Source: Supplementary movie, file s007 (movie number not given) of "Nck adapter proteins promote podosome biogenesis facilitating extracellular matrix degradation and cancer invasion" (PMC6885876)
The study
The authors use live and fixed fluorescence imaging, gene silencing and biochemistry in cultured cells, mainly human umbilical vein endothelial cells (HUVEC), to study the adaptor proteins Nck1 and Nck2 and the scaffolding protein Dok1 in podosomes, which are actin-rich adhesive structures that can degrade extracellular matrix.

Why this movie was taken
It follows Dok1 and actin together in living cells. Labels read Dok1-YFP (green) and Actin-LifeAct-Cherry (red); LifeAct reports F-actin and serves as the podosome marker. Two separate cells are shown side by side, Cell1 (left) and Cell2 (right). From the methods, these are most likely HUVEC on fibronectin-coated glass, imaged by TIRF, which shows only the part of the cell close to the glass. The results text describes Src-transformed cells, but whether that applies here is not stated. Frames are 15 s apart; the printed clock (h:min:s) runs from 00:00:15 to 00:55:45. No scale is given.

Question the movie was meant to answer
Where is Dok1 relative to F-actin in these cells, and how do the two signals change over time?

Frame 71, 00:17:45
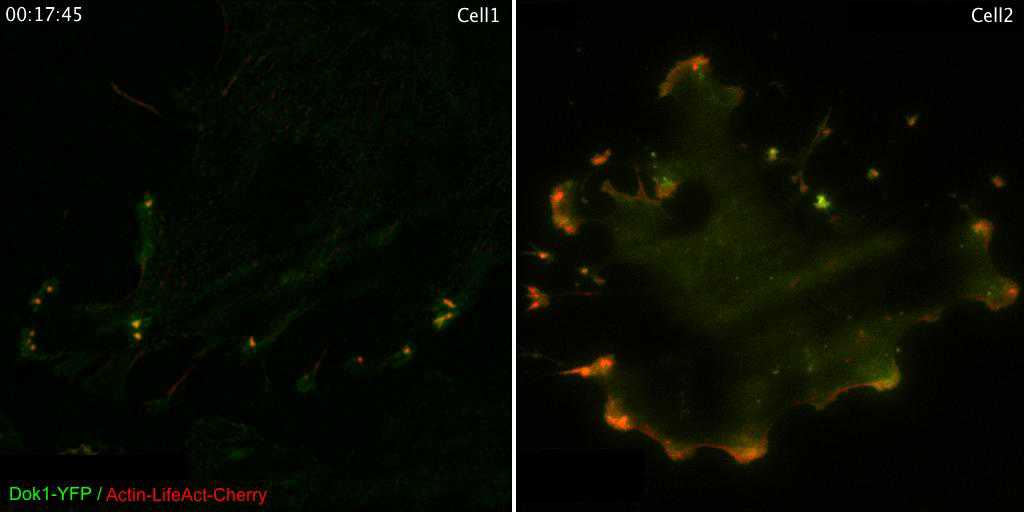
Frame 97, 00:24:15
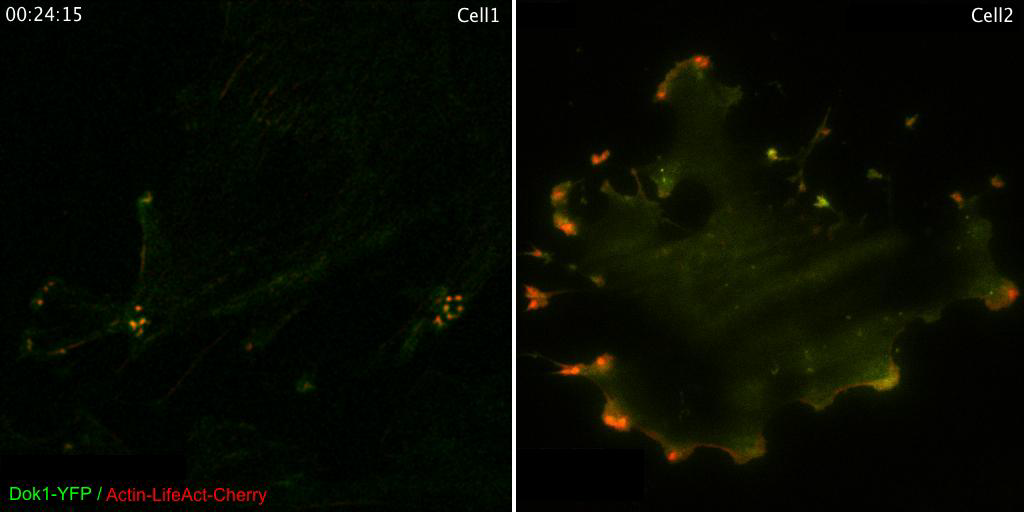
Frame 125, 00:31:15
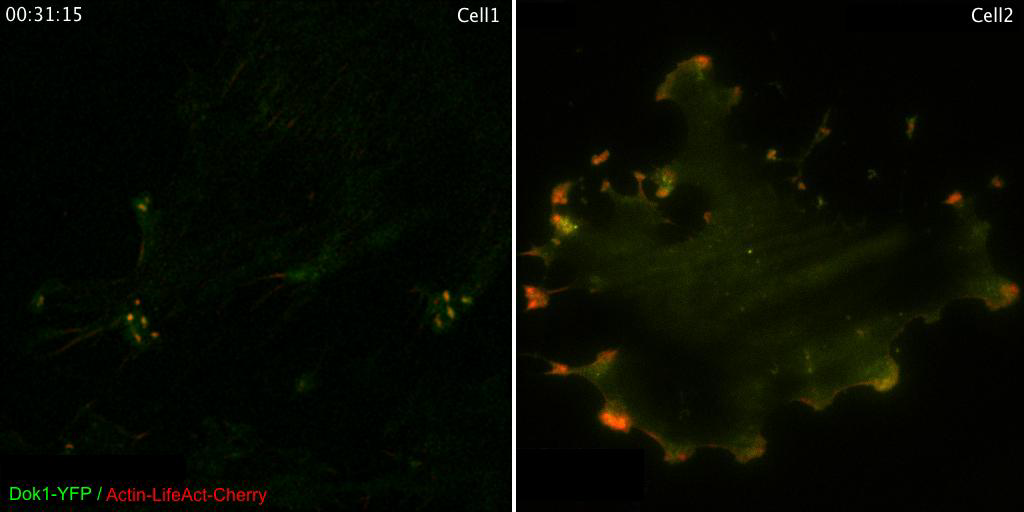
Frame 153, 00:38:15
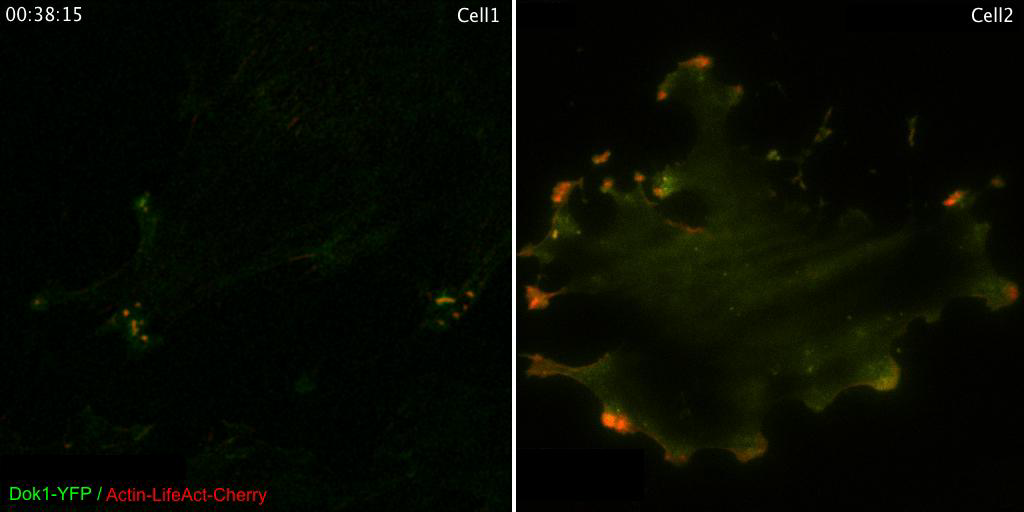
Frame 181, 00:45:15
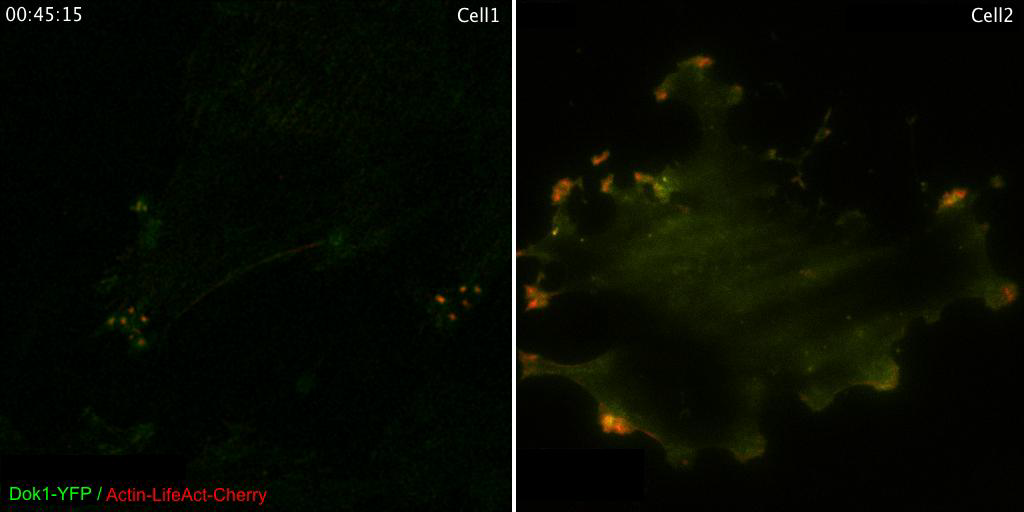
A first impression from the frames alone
Actin patches appear in sequence around the rim of a rounded gap before an actin-rich, Dok1-poor arc closes it. Seen: the gap keeps a smooth, rounded outline for about half an hour. Compact LifeAct patches then appear on the side facing the body (about frames 108-134) and at the lower rim (127-140). The lower signal widens into an arc (146-165), and the gap fills by about frame 178. The notes describe the arc but not the earlier rim patches or the rounded geometry. Known: endothelial cells can close openings and small wounds with actin-rich ventral lamellipodia. Inference: this may be such a closure front, triggered locally on the rim, in which Dok1 is not enriched. It would separate Arp2/3-type membrane closure from Dok1-rich adhesion within one cell. The gap could instead be basal membrane raised off the glass, or an open bay in the edge.

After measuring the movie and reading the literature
Actin front fills part of a cell gap
In one cell, small actin patches light up on one side of a rounded dark gap, and one of them widens into an actin-rich edge that fills the lower part of the gap, while the upper part and two neighbouring dark areas fill without such an edge.

This is one event in one cell. Cell2 carries a rounded dark gap beside a podosome cluster. The first reader's sequence is real: a LifeAct patch holds on the body-facing rim at frames 104-143; a second flickers on the lower rim, returns at frame 126 and widens into a front that moves up while the gap falls from 1,693 px (frame 145) to 291 px (frame 177). There is no meaningful drift, splicing or saturation, and flashes favour the rim over the cell body.

The tests against a broad reading come next. Of three dark areas scored with one fill test, only this gap has an actin front; the neighbouring gap and the lower-left bay fill with 0% actin-rich pixels. Inside this gap the front accounts for part of the filling: 30% of lower-half pixels are actin-rich as they fill, 0% of the upper half, and 0% during the earlier shrinkage. The result depends on threshold, 7% to 33% overall. Actin leads edge movement at four of eight columns, follows at two and is unrelated at two. At the right patch the edge stalls, while patch-free rim advances.

Dok1 is not left out of the front. It rises above body level, and its ratio to actin, 0.50, is close to other bright actin, 0.53; it is slightly lower in 30 of 40 frames. Only the cluster next to the gap, 0.80, makes it look poor. The proposed split between Dok1-free closure and Dok1-rich adhesion is not supported.

I infer a lamellipodium-like protrusion from part of the rim, about 65% likely. The main rival is membrane held off the glass that settles again. It gains from a gap floor that is brighter than the neighbour's (27% against 20% of body Dok1). A membrane marker, a second focal plane and Arp2/3 or Rac1 inhibition are needed, and none can be run here. Cause and mechanism are untested.

The paper does not report this. Its only figure of the experiment, Fig. 6D-G, is about colocalization in podosomes. Fig. 2A shows similar rounded clear areas in other Src-transformed cells, so the geometry is ordinary. Closure of holes in HUVEC by actin-rich waves from the rim is established (PMC5490010). What is left is a single example in a podosome-forming cell, with a Dok1 readout and front-free filling beside it. The two other movies cannot test it.

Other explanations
1. Ventral membrane held off the glass that re-settles, actin following contact: about 22%. For: the gap floor keeps 27% of body Dok1 and 21% of LifeAct, more than the neighbouring gap (20% and 11%), which argues for cell material above it; at 2 of 8 columns actin follows the edge; most of the gap fills with no actin front. Against: an advancing edge with actin at its tip in the lower half; haze inside a more enclosed gap could also raise the floor.
2. Ventral adhesive F-actin wave that met the gap: about 8%. For: spots and fronts on the ventral side are known (PMC3206032). Against: those are defined as independent of the cell edge; here signal stays on the rim.
3. New podosomes on the rim as the source of the front: <5% for the front; plausible for the right patch, which is compact, long-lived and does not move the edge.
4. Display, focus, bleaching, compression: <3% for the event; fine colour ratios are less safe.
5. Randomly placed flashes: <3%, with the caveat that both shifted-mask tests failed (the first, contaminated by the outer edge, gave 12% of shifts at or above the observed value; the second found no valid placement).

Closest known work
Nearest, opened by passages: PMC5490010. HUVEC transcellular tunnels (up to about 10 um radius) reseal by lamellipodia-like membrane waves from the rim, MIM and Arp2/3 dependent, with LifeAct movies. Same: rounded gap, LifeAct-rich rim, protrusion into the gap. Differs: toxin-treated, tested mechanism; no Dok1 or podosomes in the passages read.
PMC10959525 (opened by passages): LifeAct movies of tunnel opening and closure cycles in HUVEC at the thin periphery. Same kind of cycle, different trigger.
PMC7815704 (opened by passages): review; Rac- and Arp2/3-dependent lamellipodia seal pores and micro-wounds (citing Martinelli 2013, PMC3639391, not available); JAIL close gaps between cells.
PMC3206032 (opened by passages): ventral F-actin spots and waves, 1.61 um/min, edge-independent.
Abstract only: PMC12527913, curvature sets closure mode in multicellular gaps; PMC4370635, rosette-like F-actin waves.
Left as new: only a single untreated-by-toxin-as-far-as-stated example in a podosome-forming cell, with the Dok1 readout, and front-free filling beside it. No paper found on Dok1 at a closing gap.

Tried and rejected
Drift, splices, saturation: none that matter. Dok1-poor front as a special feature: rejected. Right patch as driver of closure: rejected. Front as needed for gap filling: rejected. General lead of actin over movement: narrowed to 4 of 8 columns (a check had tested only three columns without a null). Earlier claim that the two gap floors are alike: withdrawn, 27% against 20% green and 21% against 11% red. Random-shift null: unusable, replaced by fixed boxes. Gap areas before about frame 40 are clipped by my window. A misplaced box in a check is ignored. A check ran out of memory and was rerun as a check. Other movies are clipped.

